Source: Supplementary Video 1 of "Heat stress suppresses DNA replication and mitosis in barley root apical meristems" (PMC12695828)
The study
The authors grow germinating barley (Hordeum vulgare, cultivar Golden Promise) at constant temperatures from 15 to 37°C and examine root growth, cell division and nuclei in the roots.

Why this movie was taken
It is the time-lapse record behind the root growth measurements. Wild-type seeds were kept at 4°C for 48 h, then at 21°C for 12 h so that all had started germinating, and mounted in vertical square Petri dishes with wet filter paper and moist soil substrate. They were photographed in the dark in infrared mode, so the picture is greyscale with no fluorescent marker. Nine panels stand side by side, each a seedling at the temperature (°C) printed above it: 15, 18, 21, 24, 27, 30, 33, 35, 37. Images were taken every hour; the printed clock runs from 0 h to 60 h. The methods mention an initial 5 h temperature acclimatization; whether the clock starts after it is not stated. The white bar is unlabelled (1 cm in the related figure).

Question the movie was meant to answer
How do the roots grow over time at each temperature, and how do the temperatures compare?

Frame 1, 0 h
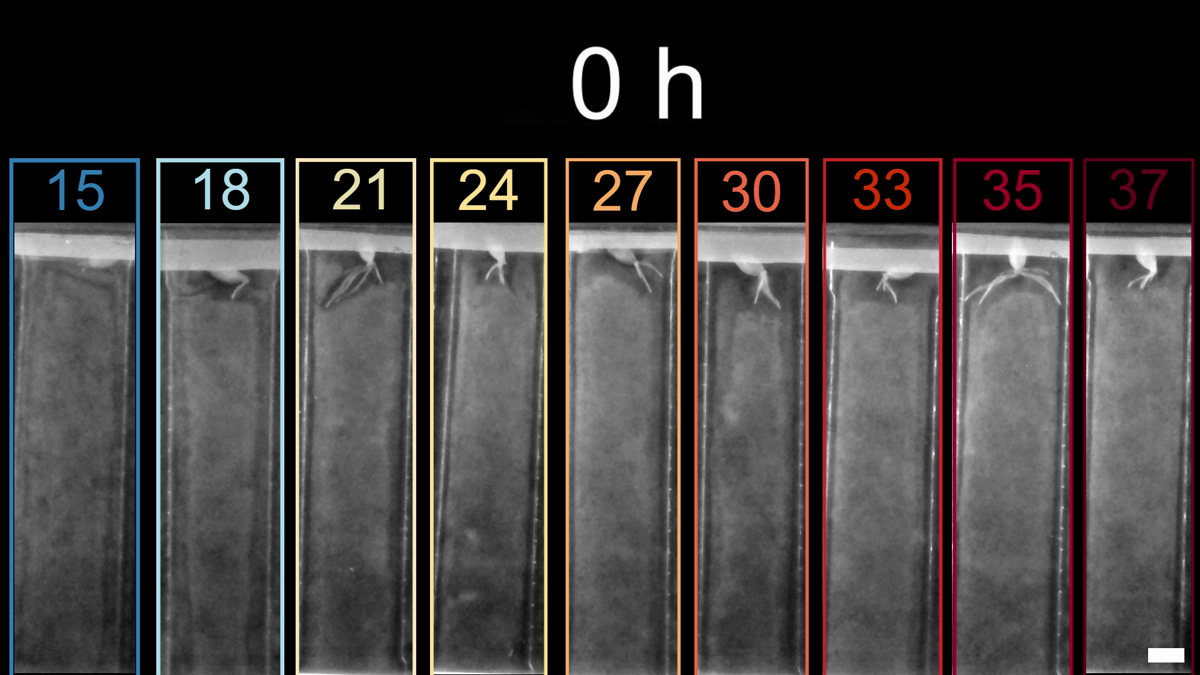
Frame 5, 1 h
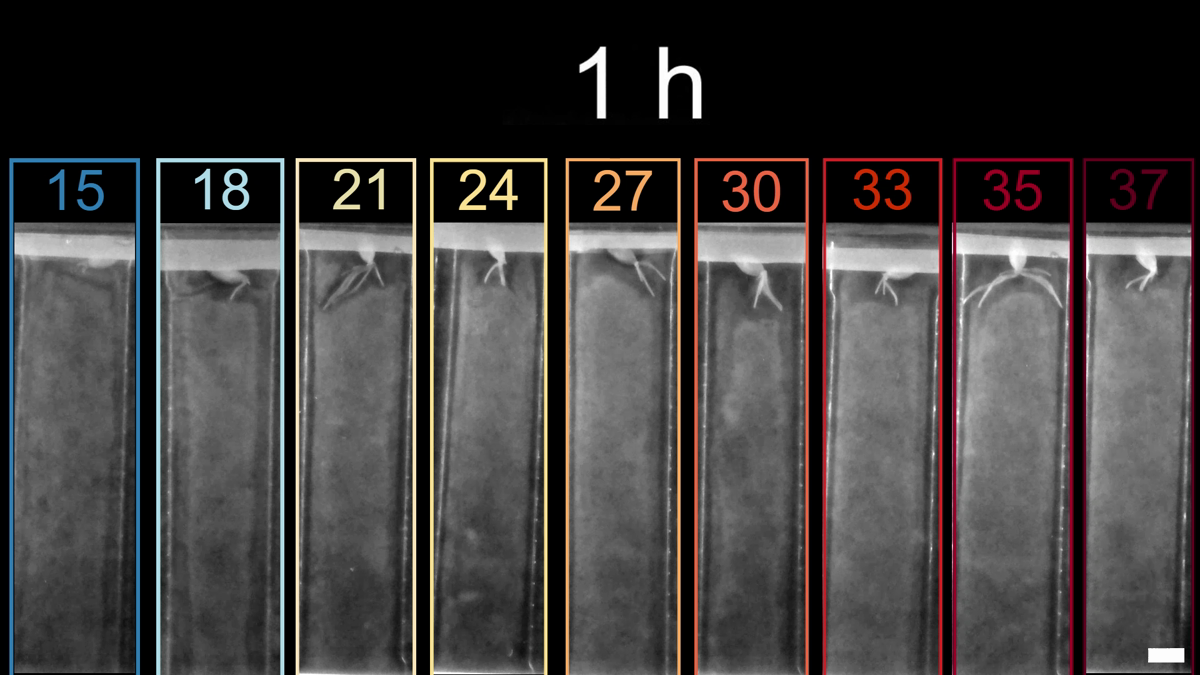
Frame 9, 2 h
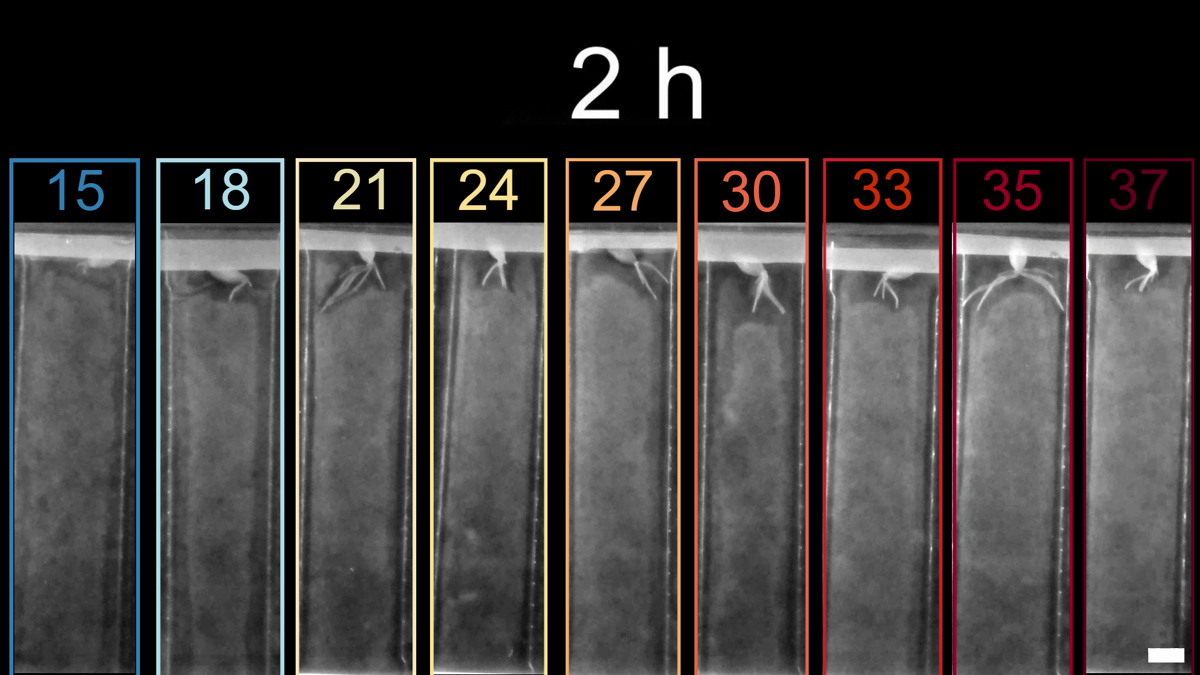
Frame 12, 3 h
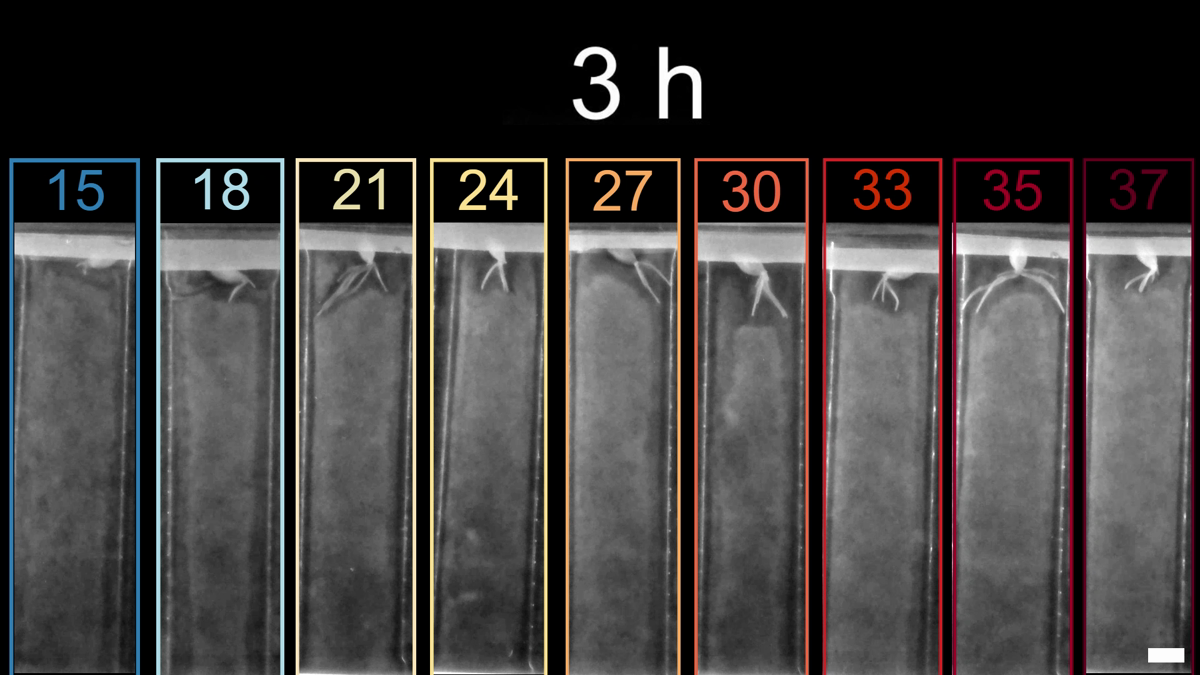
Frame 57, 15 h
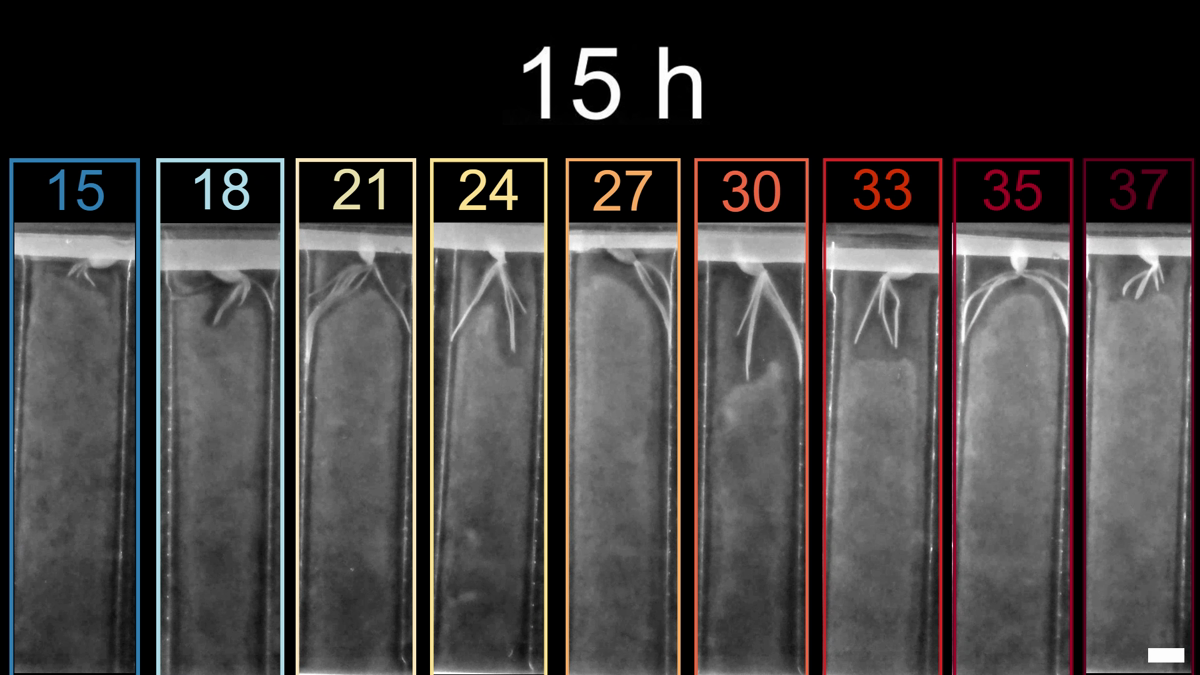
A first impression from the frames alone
Root growth fades after a temperature-dependent delay, so the apparent optimum shifts downward with time. Frames: roots at 30, 33 and 35°C all start near 1 mm/h (bar taken as 1 cm). They then decline at different times: within about 10-15 h at 35°C, after about 30 h at 33°C and after about 45 h at 30°C. The 15, 18, 21 and 24°C roots keep going, and by 45-53 h the 18°C root outpaces 33°C and matches 27-30°C. A single growth rate per temperature would hide this. Inference: heat injury may add up as a dose of time and temperature until the supply of meristem cells runs out. Cells already made could keep elongating for a while, which would produce the delay. Faster use of grain reserves is an alternative at 30°C. There is one seedling per temperature.

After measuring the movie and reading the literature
Hot barley roots slow down after a delay
Barley roots kept at 33 or 35°C grow at first and then fade to a near stop, sooner at the hotter temperature, while cooler roots keep going; the paper that made the movie already plots and describes this.

What cannot be settled here comes first: there is one seedling per temperature and no other movie, so cause, and any law linking temperature to delay, are untested.

What is seen is clear. Barley roots placed at high temperature grow and then give out. In kymographs along individual roots, 3 of 3 tracked roots at 33°C, 2 of 2 at 35°C and 1 of 1 at 37°C fade to near zero, against 0 of 5 at 18, 21 and 24°C. A 24°C root moves at 1.6-1.9 mm/h from 8 h to the end. The leading 33°C roots peak near 1.3 mm/h at about 20 h, reach half speed at 41 and 45 h, and creep at about 0.2 mm/h in the 50s. The 35°C roots are down to half by 11-18 h and have stopped by about 30 h. Late on, the 18°C root outpaces 33°C and matches 27 and 30°C.

Parts of the first reading fail. The 30°C root has no break at 45 h; it slows after about 54 h, as 27°C does, near the dish bottom. In tip speed 24°C leads or ties from about 8 h, so there is no gradual drift of the optimum in this movie.

The finding is in the source paper. Results 3.1 gives about 42 h for 30-33°C, 12-24 h for 35°C, and a 60 h maximum at 24°C; Figure 1C plots it for four plants per temperature, and there the leader does pass from 30 to 24°C. The authors also propose exhaustion of seed energy.

On mechanism, the ordering fits a summed heat dose, but two stop times cannot test it; counting the 5 h at temperature before hour 0, extrapolation to 30°C falls well beyond the record. Exhaustion of dividing cells is not favoured: after 24 h at 35°C the mitotic index is 7.1%, against 7.3% at 21°C, when the movie's 35°C tips barely move. This is not decisive, since the four-plant mean is still growing then and slowed mitosis raises the index.

My earlier suggestion that 33°C roots stop together weakened on retracking: the late root reaches half speed near 36 h, not 42 h. It still fades in the same period as its older neighbours, but this is three roots of one seedling. Overall: real, replicated in print, already reported, low interest.

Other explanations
1. Seedling-wide exhaustion of endosperm energy (the authors' speculation). For: dark-grown; roots of one 33°C seedling fade in the same period. Against (inferred): 35°C roots stop after about 1 cm. About 25%.
2. Blocked phloem unloading at the tip, shown in Arabidopsis at 30°C (PMC8879574). Untested here; about 15%.
3. Drying or low oxygen in sealed dishes. Not testable; about 15%.
4. Dish bottom or lost contrast: rejected for 33-37°C, whose tips are in plain view far from the bottom. Unresolved for 30°C, about 1 cm from the bottom at 60 h.
5. Seedling variation: unlikely for the plateaus at 33-37°C (Fig 1C, n=4); likely for small differences among 21-30°C.

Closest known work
PMC12695828 (opened; the source) is nearest: same experiment, same statement, in root area. Left as new: only tip speeds of single roots in one seedling per temperature. PMC8879574 (opened in part): Arabidopsis at 30°C, slower roots, smaller meristem, reduced unloading; no graded delay. PMC10233379 (opened in part): hourly infrared Arabidopsis root growth; promotion below heat stress. PMC11769069 (opened in part): review; nothing closer in the passages read. PMC8213714 (abstract only): thermal death time model, injury rate rising exponentially with temperature, ectotherms. PMC13175945 (abstract only): treatment duration and oak leaf heat tolerance.

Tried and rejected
First-passage tracking failed at root crossings and along dish spacers; guided edge tracking replaced it, with raw kymographs as the check. Retracking overturned my earlier near-synchrony of 41-45 h at 33°C and the false 34 h half-time for 35L. Panel drift: near zero in a check, except a sideways value at 30°C (up to 5 px) measured where roots later enter, unresolved. Extrapolated dose line: does not explain 30°C. Literature searches found nothing nearer than the source.

